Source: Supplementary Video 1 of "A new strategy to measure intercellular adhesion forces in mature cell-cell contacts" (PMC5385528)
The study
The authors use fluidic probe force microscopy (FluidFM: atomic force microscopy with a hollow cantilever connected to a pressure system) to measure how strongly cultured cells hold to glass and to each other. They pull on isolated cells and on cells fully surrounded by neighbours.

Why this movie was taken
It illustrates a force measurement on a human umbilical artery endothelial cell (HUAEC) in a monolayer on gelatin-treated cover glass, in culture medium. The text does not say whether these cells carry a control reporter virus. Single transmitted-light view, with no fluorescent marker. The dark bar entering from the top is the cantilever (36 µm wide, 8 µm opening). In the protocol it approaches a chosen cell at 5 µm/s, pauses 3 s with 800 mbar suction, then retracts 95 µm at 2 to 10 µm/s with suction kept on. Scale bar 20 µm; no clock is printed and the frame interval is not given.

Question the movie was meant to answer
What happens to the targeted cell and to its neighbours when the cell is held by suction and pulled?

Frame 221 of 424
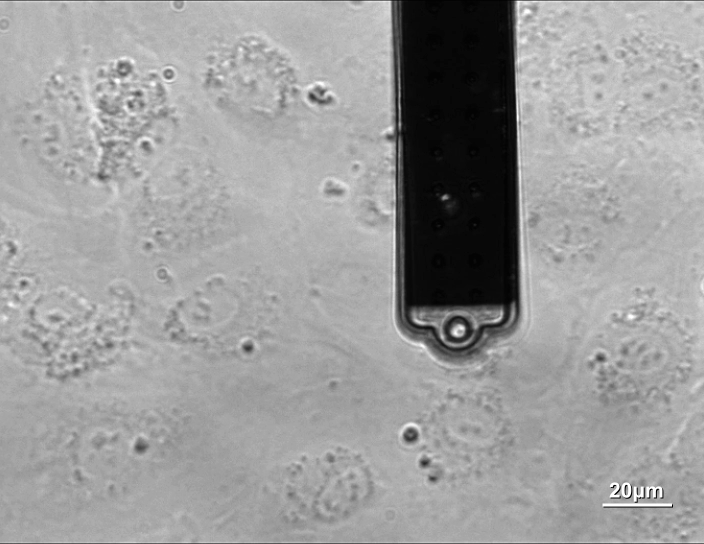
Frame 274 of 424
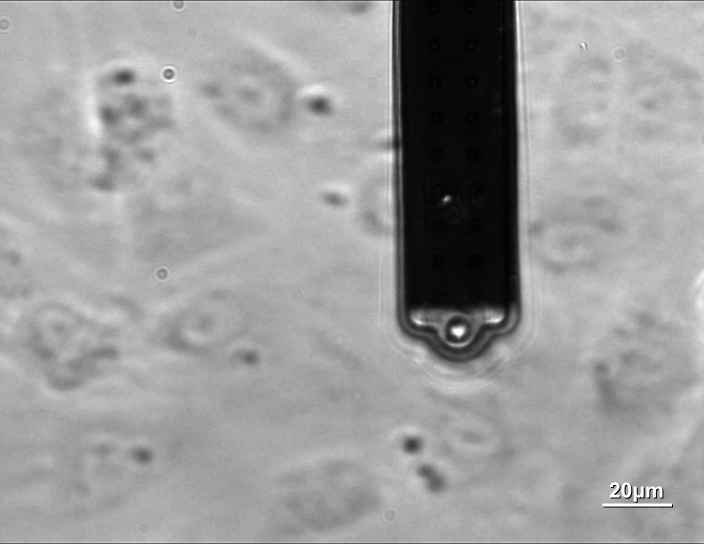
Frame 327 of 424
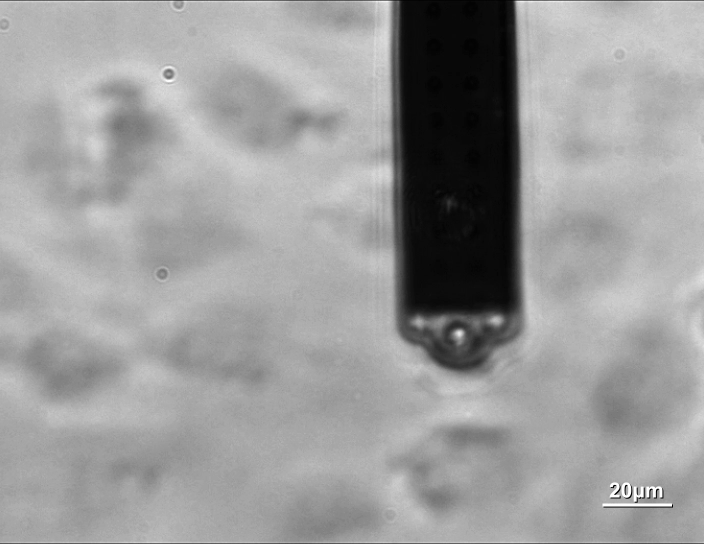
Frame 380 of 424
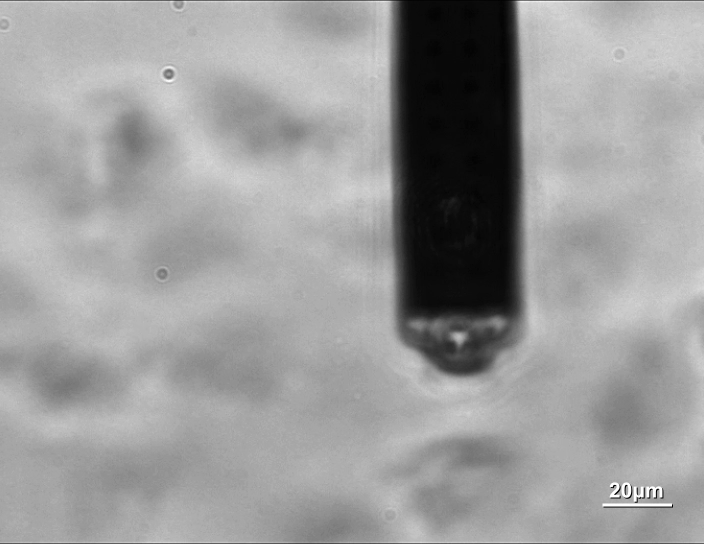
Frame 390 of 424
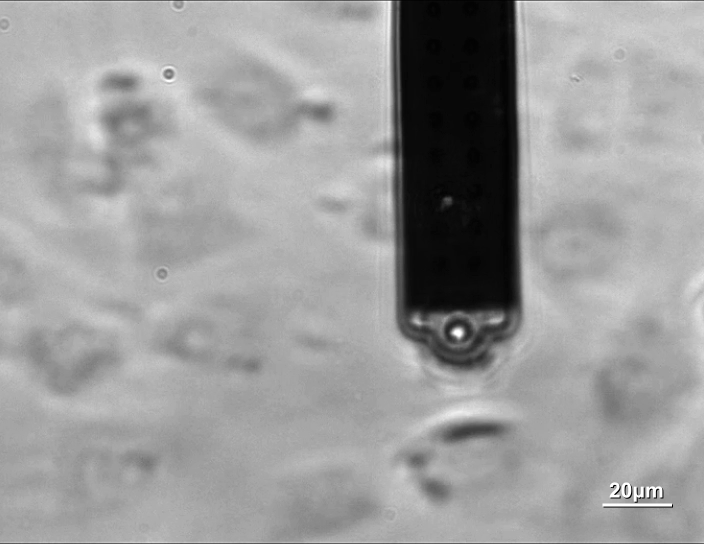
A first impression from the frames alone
The neighbour moves away from the pulled cell, past its own rest position, with no visible tug toward it first. Seen: through frame 274 the refractile bodies follow the common shift to within a few tenths of a micrometre. Between about frames 281 and 314 the gap-side body moves about 3 µm away from the target relative to distant cells, and the bodies farther back move only about 1 to 1.5 µm. Once refocused (frame 393), the nucleoli sit about 2.5 µm farther from the target than before contact. Inference: if the neighbour had only been stretched by the probe and then released, it should return to its starting place. Ending beyond that place needs tension stored in the neighbour before the pull, or a push from the peeling target. If it is prestress, the measured detachment force would include junctions already loaded by actomyosin, and the monolayer measurement would double as a laser-ablation-like tension readout. Confidence is high in the displacement and moderate in the cause.

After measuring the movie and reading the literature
Endothelial neighbours end farther from a removed cell
In the two movies where an unmodified or control endothelial cell was pulled out of its sheet, the neighbouring cells ended up slightly farther from the hole than they began, which is what a sheet already under tension would do, although the cause was not tested.

What could not be tested comes first: there is no myosin inhibitor, no force trace for this pull, no focus on the sheet while it is pulled, and only one cell per condition. The cause is therefore inferred.

What is seen is that in 2 of 2 movies of unmodified or control endothelial cells (SV1, SV3) the neighbours end farther from the removed cell than they began. In the main movie the nearest cell's gap-side body moves about 3 µm, the bodies behind it 1.2-1.3 µm and the nucleoli about 2.6 µm. Probe contact alone moves nothing measurable, and little changes after refocusing. The first reader's displacement is sound.

The effect is not confined to that cell. The right flank ends 0.74 µm outward at 26-38 µm and 0.32 µm at 38-49 µm; the left flank 0.20 µm at 38-49 µm. Other sectors overlap the nearest cell and are not counted separately. The nearest cell's far larger, partly sideways movement, with a thick fold at its edge, probably adds tearing or folding.

'No tug first' does not stand as a general statement. Approach frames with equal defocus remove the focus shift. The right flank then moves up to about 1 µm toward the probe at frames 290-305 before ending outward. In the nearest cell, several tracks lean 0.1-0.2 µm toward the target before frames 281-284, and the nuclear patch up to 0.4 µm, all near the noise or with a weaker match. Lift out of plane may mimic this.

The other movies are mixed. SV3 shows 0.54 µm outward at 35-55 µm, well outside random centres, although nothing nearer than 45 µm was trackable. SV4 (MSX1) is borderline at 0.13 µm, and L929 fibroblasts show -0.07 µm. The main movie's 0.27 µm exceeds its upper random limit of 0.19, but the lower limit is -0.30, so that test is weak. The order across conditions is only a lead.

Best explanation, about 60%: release of tension already in the sheet, with local tearing at the nearest edge. On an estimated clock, the outward turn falls after the representative force peak of Figure 4a.

The parts of the paper read, Figures 1 and 4 and the supplement text do not report neighbour displacement. The nearest opened work, PMC10103301, shows contractile traction rising and then falling after the force peak in isolated HeLa cells. Neighbour displacement in a sheet is what remains new: a new case of a known kind.

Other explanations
1) Local tearing, retraction or folding of the nearest cell's edge, carrying its surface bodies (about 20% as the main cause; likely contributor to the 3 µm): supported by the thick dark fold and the tangential movement. Does not explain the right and left flanks or SV3.
2) Push by the peeling target or flap (about 10%): not excluded for the nearest cell; a push on one side does not predict outward shifts on the right and left as well.
3) Active contraction of neighbours on injury (about 7%): onset within seconds and little creep after frame 393 argue against, not decisively.
4) Drift, parallax or distortion (<3% for the end state): same-focus comparison, common shift removed, before->contact null. A real concern for all positions during the pull, including the apparent inward tug.
5) Stretch by the probe and simple return: an inward phase is seen on the right flank, but return alone does not place the cells beyond their starting position.

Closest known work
Nearest opened: PMC10103301, FluidFM with traction microscopy on isolated HeLa. Traction rises on pulling, falls after the force peak, cytochalasin D abolishes it, and the authors conclude planar traction supports resistance to detachment. Same: FluidFM pull, contractile preload lost after the peak. Differs: isolated cells and substrate. What is left as new: the displacement of neighbours in a sheet, and its end beyond the starting place.
PMC12996985 (opened): FluidFM of cells lying on a monolayer; passages found give no neighbour recoil.
PMC5680264 (opened): VE-cadherin tension sensor; no ablation or recoil text.
PMC4309897 (abstract only): gap-edge traction in epithelial closure. PMC10366990 (abstract only): recoil after laser cuts as a tension readout.
That tense cell sheets recoil when cut is established knowledge.

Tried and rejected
Raw tracking through defocus (common focus-dependent shift), replaced by approach frames at equal defocus. Chain tracking after frame 305 drifts (body2 reaches 14 px at frame 350 against about 4 px in focus). First nucleolus match locked on a wrong feature (-14 px), redone in a check. First SV3 reference was poorly matched (correlation 0.079), replaced by an in-contact window. A check's far MAD of 0 is an integer-pixel result; no numbers taken from it. A check gave no output. Patches beside the moving cantilever in a check are artefacts. My earlier statement that four flanks independently move outward is narrowed to two besides the nearest cell, because the inner left and lower bins overlap that cell.

